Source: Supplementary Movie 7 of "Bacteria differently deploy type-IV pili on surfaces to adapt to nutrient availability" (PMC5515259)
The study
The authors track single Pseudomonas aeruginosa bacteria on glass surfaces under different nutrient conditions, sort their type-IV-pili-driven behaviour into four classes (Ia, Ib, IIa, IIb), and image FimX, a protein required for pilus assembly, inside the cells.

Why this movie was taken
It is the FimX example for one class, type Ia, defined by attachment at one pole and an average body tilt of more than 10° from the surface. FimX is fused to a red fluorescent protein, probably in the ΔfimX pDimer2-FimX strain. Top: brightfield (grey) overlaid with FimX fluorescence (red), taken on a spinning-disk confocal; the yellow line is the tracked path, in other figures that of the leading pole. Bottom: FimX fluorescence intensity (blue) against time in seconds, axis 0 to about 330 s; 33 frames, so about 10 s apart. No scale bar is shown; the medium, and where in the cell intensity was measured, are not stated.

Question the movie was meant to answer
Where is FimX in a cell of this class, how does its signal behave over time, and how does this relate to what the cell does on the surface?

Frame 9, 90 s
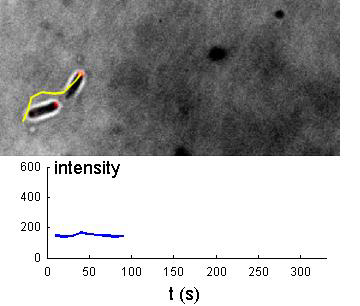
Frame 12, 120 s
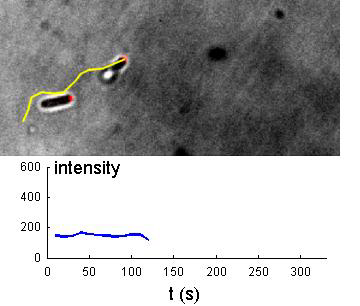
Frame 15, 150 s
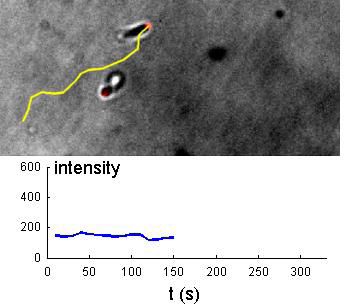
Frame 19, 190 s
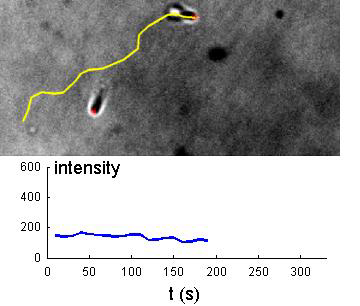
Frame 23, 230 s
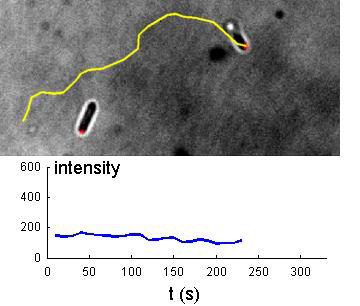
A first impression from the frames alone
A cell makes a large change of course by flipping over its FimX-rich pole, apparently without moving FimX to the other pole. At 140 s the second cell lies nearly flat with FimX in front. At 150 s the FimX-bearing end is down while the other end is raised on the far side of it. From 170 s the cell departs on a very different course, still FimX-rich pole first. Large heading changes in twitching cells are usually attributed to switching the active pole; here the body may be turned round mechanically while polarity is kept. The competing reading, that FimX relocated between poles within 10 s, needs a much larger displacement of the former rear, so it is less parsimonious but is not excluded at this sampling.

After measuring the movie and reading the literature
Standing bacterium changes direction, possibly keeping its front end
In one filmed event, a crawling bacterium stands up on its FimX-marked end and comes down facing a very different way, probably with the same end still in front, but a 10-second gap leaves a swap of the marked end possible.

The decisive test cannot be run: nothing labels the two ends independently across the 10-second gap from 140 to 150 s. What follows rests on one event in one cell.

The event is real. The second cell crawls right, its single FimX spot in front, until 140 s. At 150 s it stands with the FimX end down and the other end raised to the upper right. It then leaves downward, FimX end leading. The axis swings about 134 degrees in one interval and the course changes by about 114 degrees. There is no drift, and the dark core has the same length before and after, so a cell swap is unlikely. The turn in course comes at 150-160 s, while the cell is still up. The other two upright excursions in this movie, both by the tracked cell, gave no such turn.

The marked end was probably kept. It would then have moved 20 and 18 pixels, within the largest FimX steps of the tracked cell (24 of 29 steps' maximum) and near that of the Movie 8 cell (20.7). A switch would need the old rear to move 48 pixels. But total end movement is about equal in the two readings, and a switch needs less body rotation, so the first reader's parsimony argument is weaker than stated.

FimX is also not static. At 200-220 s a second spot stands at the trailing end, gone by 230 s; a Movie 9 visitor gains one within ten seconds. Jain and colleagues report bipolar FimX in pausing cells, but residue of a switch would look the same, and the tracked cell shows no such spot when flat or nearly flat later. Trailing spots on lying flat thus appear in 2 of 3 cells. A raised end is out of focus, so its lack of signal says nothing. The strain is presumably flagellated, so brief detachment is possible.

Movie 5 shows an upright cell being re-aimed, without FimX. My counts there did not tie large turns to upright phases alone, though tracking was poor. No other movie opened repeats the event with FimX followed (0 of 5).

The source paper already reports crawling cells that walk (Supp. Fig. S2). Its Fig. 2a shows only the tracked cell, and Figs 1 and 3 do not follow FimX through a turn. What remains new is one event in which FimX is seen at the standing end before and after a large turn: a new case of a known kind. Cause and pole identity are untested.

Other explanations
1) FimX relocated between poles within 10 s (about 20%). FOR: FimX at one pole changes within a frame interval in 2 cells: 1328 to 78 (frames 22-23) and 226 to 4644 (Movie 9 visitor, frames 4-5). The trailing spot in frames 20-22 could be residue at the former leading pole, and the tracked cell shows no trailing spot when nearly flat at frame 15 after an upright phase, or in frames 26-29 and 32 (54-208, some masked), so such a spot is not a general landing effect. Less body rotation is needed. AGAINST: 48 px step of the rear; single spots of similar brightness in frames 14 and 15 (4392, 3762); trailing spots also occur in the Movie 9 visitor and in pausing cells.
2) Brief detachment or flagellar move (about 11%). FOR: the strain derives from wild-type PAO1, so it is presumably flagellated. AGAINST: the spot is only 20 px ahead, FimX end down.
3) A different cell landed there (about 3%). AGAINST: same core length and similar brightness.
4) Overlay, drift or compression artefact (under 1%): brightfield alone shows the flip.

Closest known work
Nearest: PMC5515259 (source, opened): same walking excursion by unipolar cells; no FimX readout through a turn. PMC5595344 (Jain 2017, opened): FimX at the leading pole in 78% of moving cells, bipolar when cells pause, back at the leading pole on resumption, 20 s frames; same polarity rule and like frames 20-22; at an agar-glass interface, no upright flips in the passages read. PMC4263163 and PMC5385500 (opened, passages): slingshot motion and sudden reorientation after pilus release; no FimX in the passages read. PMC10519157 and PMC11371657 (opened, passages): reversals, the alternative route to a new direction. Gibiansky 2010 and Conrad 2011: known only through citations; PMC3072661 unavailable. Left as new: one event with FimX visible at the standing end before and after a turn above 90 deg.

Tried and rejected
A halo-based length (33-35 to 41-42 px) hinted at a cell swap; dark-core contours gave 31 and 32 px. Movie 5 blob tracking jumped to other cells late on, and the tip-based swing count has missing frames; both are reported because they do not favour the reading, but neither is relied on. The Movie 9 step test failed. Trailing red in the tracked cell at frames 4-7 (538-1318) was set aside because the second cell's FimX spot lies beside it. 'No FimX at the raised pole' is not evidence, since that pole is out of focus. The idea that a trailing spot always appears on landing was dropped: 2 of 3 cells.

